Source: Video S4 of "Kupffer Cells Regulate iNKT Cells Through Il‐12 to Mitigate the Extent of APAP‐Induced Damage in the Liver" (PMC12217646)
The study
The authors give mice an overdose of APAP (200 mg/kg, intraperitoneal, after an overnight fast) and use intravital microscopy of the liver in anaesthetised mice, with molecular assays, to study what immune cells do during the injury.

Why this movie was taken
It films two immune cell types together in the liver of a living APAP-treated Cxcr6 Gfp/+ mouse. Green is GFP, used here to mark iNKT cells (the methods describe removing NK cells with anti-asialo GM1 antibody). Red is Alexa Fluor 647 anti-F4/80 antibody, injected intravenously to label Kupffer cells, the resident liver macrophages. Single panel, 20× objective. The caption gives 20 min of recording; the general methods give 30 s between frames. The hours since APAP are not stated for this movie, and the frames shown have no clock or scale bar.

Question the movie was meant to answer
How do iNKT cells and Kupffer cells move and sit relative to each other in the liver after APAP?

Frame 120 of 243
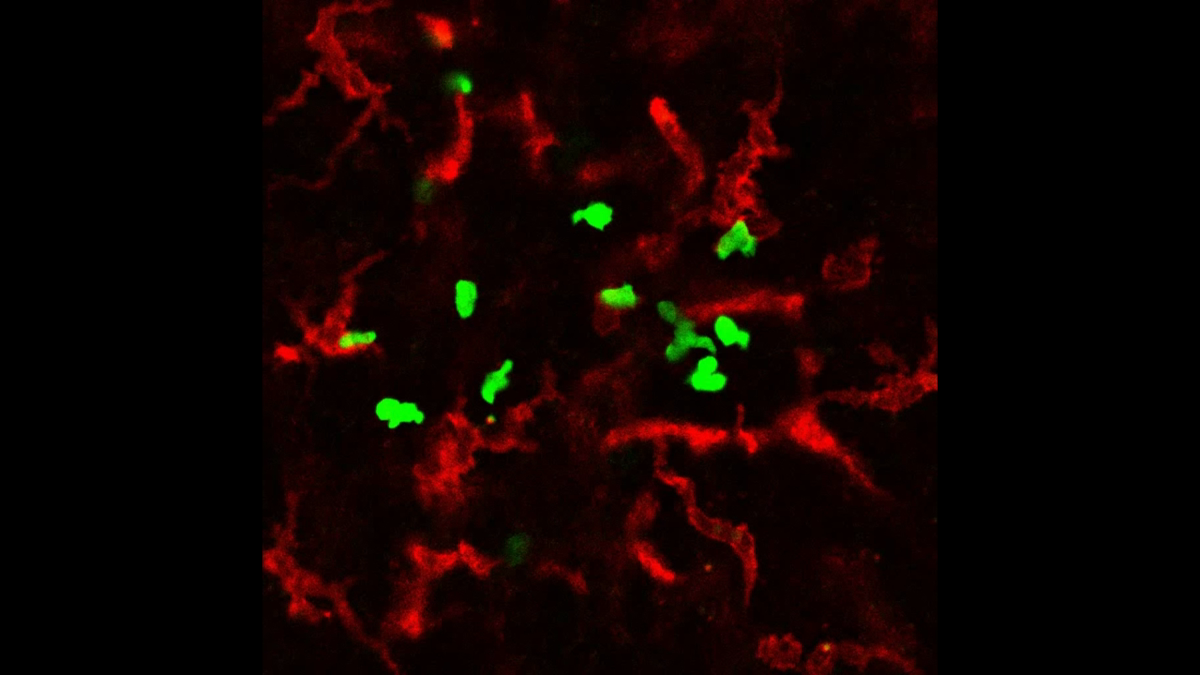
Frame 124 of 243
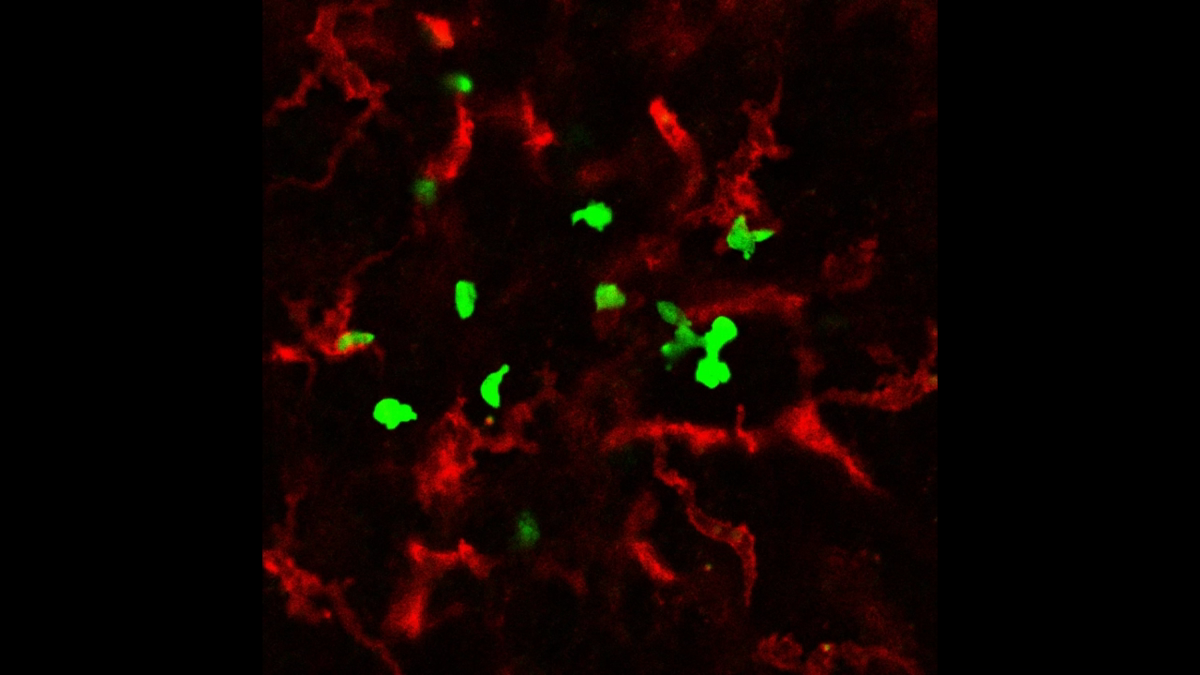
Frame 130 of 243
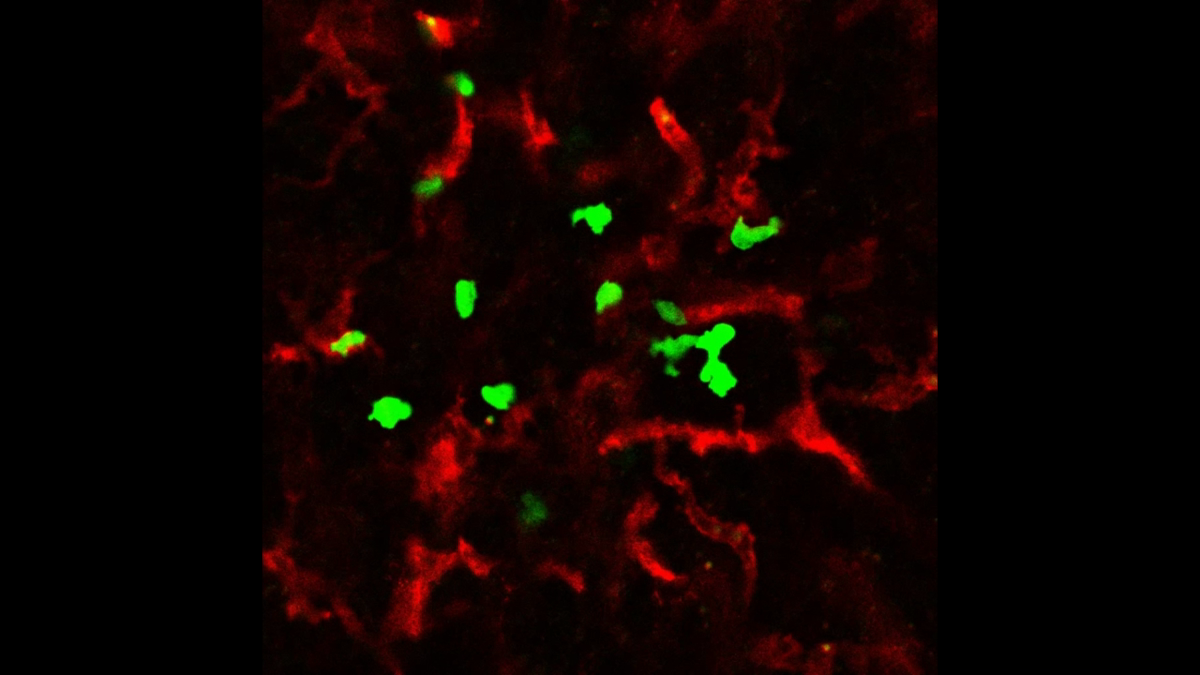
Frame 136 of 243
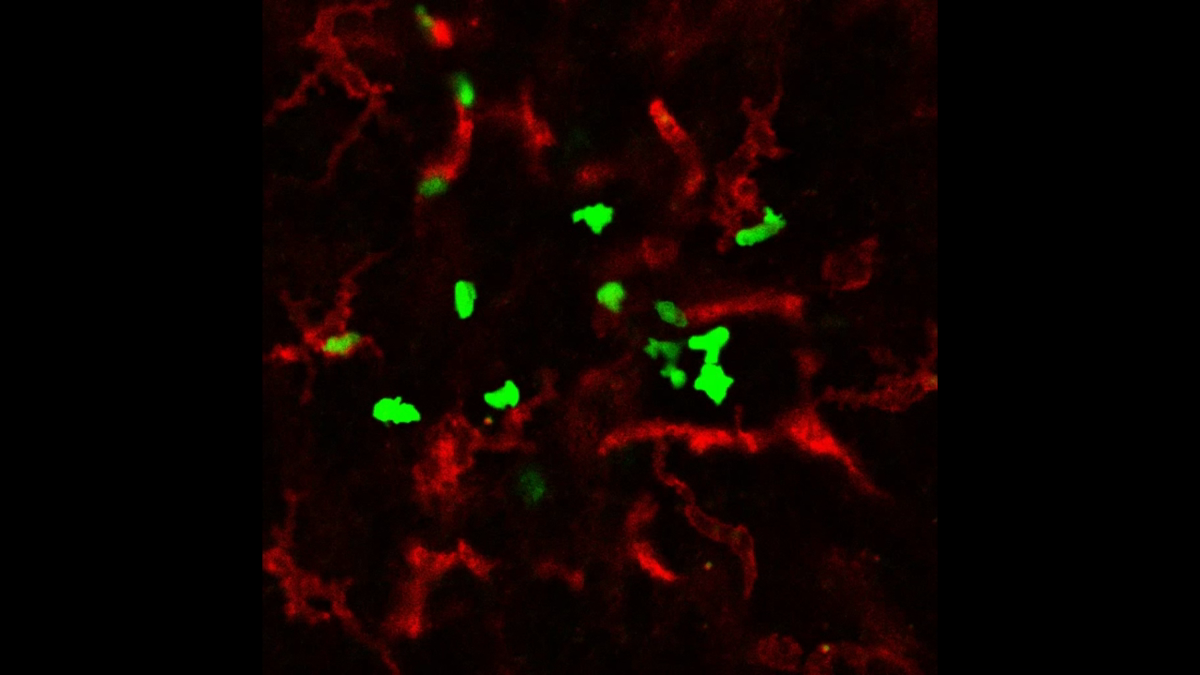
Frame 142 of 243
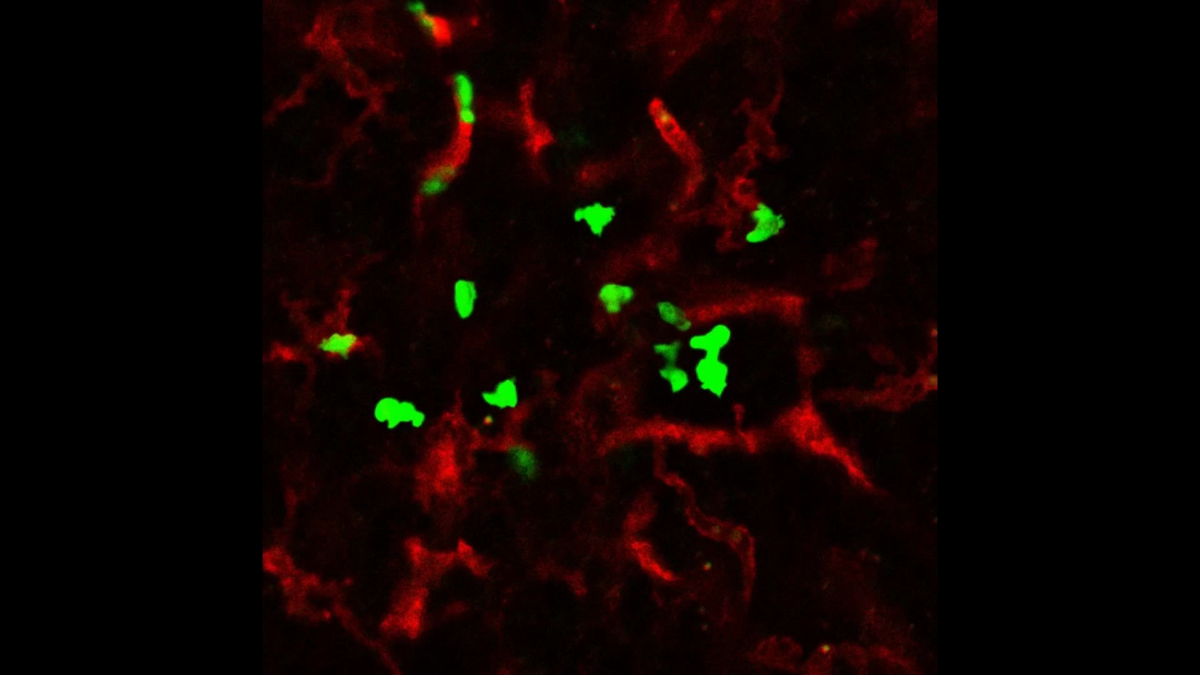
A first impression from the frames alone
The iNKT cluster sits inside a dark island framed by Kupffer cells, and its cells look unconfined. Seen: labelled macrophages outline much of a rectangle around the group (upper bar, right side, lower bar, and a curved branch to the left), most clearly from about frame 182. The bright pair lies in the dark interior, several cell widths from most of this outline. These cells are round, clover-shaped or lobed in many directions, while cells over the curved macrophage are rods or strips that move along one axis. Known: Kupffer cells sit mostly in sinusoids, and the dark spaces between are normally filled by hepatocytes. Inference: the group may have left the vessels and occupy space opened by injured hepatocytes, with shape reporting free space rather than activation. An unlabelled sinusoid crossing the island, or cells at another depth, remains possible.

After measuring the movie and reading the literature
Immune cell cluster framed by liver macrophages
In one liver after acetaminophen overdose, three tracked iNKT cells sit in a dark patch framed by Kupffer cells, one of them touching the frame, but whether they are outside the vessels could not be tested, and cell shape did not reliably follow location.

In a mouse liver injured by acetaminophen, a small group of iNKT cells lies in a dark patch with Kupffer cells along much of its border. The first reader suggested that the group had left the vessels and that its lobed shapes reflect free space. Three tests decide this: a vessel label, a hepatocyte or death label, and depth. None exists in this movie. The shape prediction could be tested in the CD31 movie S2, and it came out against the claim.

The frame is real. The moving part is about 62 images, each shown twice, with little drift. Macrophages outline most of a rectangle with a dark interior. But the spacing was overstated: of three cluster tracks, one touches the upper macrophage in 63-87% of images and in all of the last 20, the dim one comes close at times at lower thresholds, and one stays under a cell diameter away. Nor is the patch special: 4 to 7 other Kupffer-free gaps are larger.

Shape only hints at a difference. Fixed-axis rods are 2 of 4 Kupffer-associated tracks, 0 of 3 cluster tracks and 1 of 4 others; the cell with the most fixed axis of all lies far from any clear macrophage. With 11 tracks and cut-offs chosen afterwards, this is not a rule. Cluster cells change outline but hardly travel, like several other cells.

In S2, iNKT cells favour CD31-poor tissue (0.86 vs 1.01 at random points), although 77% of detections lie above the random 10th percentile. In S3 a rounder cell lies between vessels and longer ones along them, three or four cells by eye. Yet in S2 elongation rises slightly as CD31 falls, 1.24 to 1.41, in cells only about eight pixels wide. Scaled by cell size, the patch is about twice the median vessel spacing but within its 90th percentile.

My reading, about 50%, is a partly extravascular recruited cluster beside Kupffer-lined vessels. An unlabelled sinusoid is about 35%, a depth difference about 15%. Missing hepatocytes, and any cause of the shapes, are untested.

The paper already states that recruited iNKT cells move into the parenchyma in scattered or clustered form, with restricted movement and Kupffer contact. The nearest other paper opened, the same group's steatohepatitis study, describes clustering after extravasation near necrosis. What is left is the idea that shape marks location, which these data do not establish. An endothelial label with 3D shape measurement would decide it.

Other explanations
(1) An unlabelled sinusoid crosses the island and holds some or all of the group: about 35%. For: Kupffer-free gaps up to 120 px radius show that Kupffer cells do not mark every vessel; the island is about twice the median vessel spacing. Against: no faint line through it, which is weak because F4/80 does not label endothelium.
(2) The group lies at another depth than the frame: about 15%. For: one 2D plane; the dim track may be out of focus. Against: the bright pair and the bar touched by one of them are both sharp.
Separate question, what sets the shape: (3) activation, arrest or cell-cell contact. For: reviews link activation to arrest; the paper reports restricted movement and IL-4. Against: no activation marker here, and arrest is field-wide while shapes differ. As good as the geometry idea. (4) Saturation or merging of neighbours: contributes to clover outlines (touching cells were split by watershed), but lobes persist when the bright pair is separate, frames 187-199.

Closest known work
Nearest opened besides the source: PMC7797696 (same group, steatohepatitis, opened in passages). Same: iNKT cells cluster after leaving vessels, tied to hepatocyte necrosis and ROS, with Kupffer cells in clusters. Different: disease; no shape-by-location test in the passages read.
PMC12217646 (source, opened): same model; parenchymal, clustered, restricted iNKT cells and Kupffer contact stated; no shape or frame measurement found.
PMC7527534 (review, passages): in focal burn injury iNKT cells are repelled, arrest in a ring, then infiltrate. Different injury.
PMC4438604 (review, passages): liver iNKT cells crawl inside sinusoids, arrest on activation, cluster beside Kupffer cells after Borrelia.
PMC4262208 (abstract only): amoeboid cells in narrow channels become persistent and one-directional, the general form of the shape idea. PMC6581778 (abstract opening only): lymphocyte actin in transendothelial and interstitial migration.
Left as new: only the untested idea that lobed versus rod shape marks location, and the description of one framed island.

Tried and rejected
Hidden sinusoid in averaged low-level red: no ridge found, but no positive control possible. Hepatocyte autofluorescence in averaged green: too faint and compressed to outline cells. Elongation against CD31 in S2, two segmentations: trend opposite to the claim; small cells, repeats and coarse CD31 windows limit it. S1 aspect ratio 1.28 (365 detections, 6% above 1.8): also not the rods expected if sinusoids impose the shape, but the cells are smaller on a green background, so not a fair control. Spliced frames: only regular doubling. Saturation: 1,665-3,045 green px at 245 or more per sampled image, so outlines depend on threshold. The dim track and the curved-Kupffer track mix or lose cells at merges. No tool calls remain, so no missing test could be added.

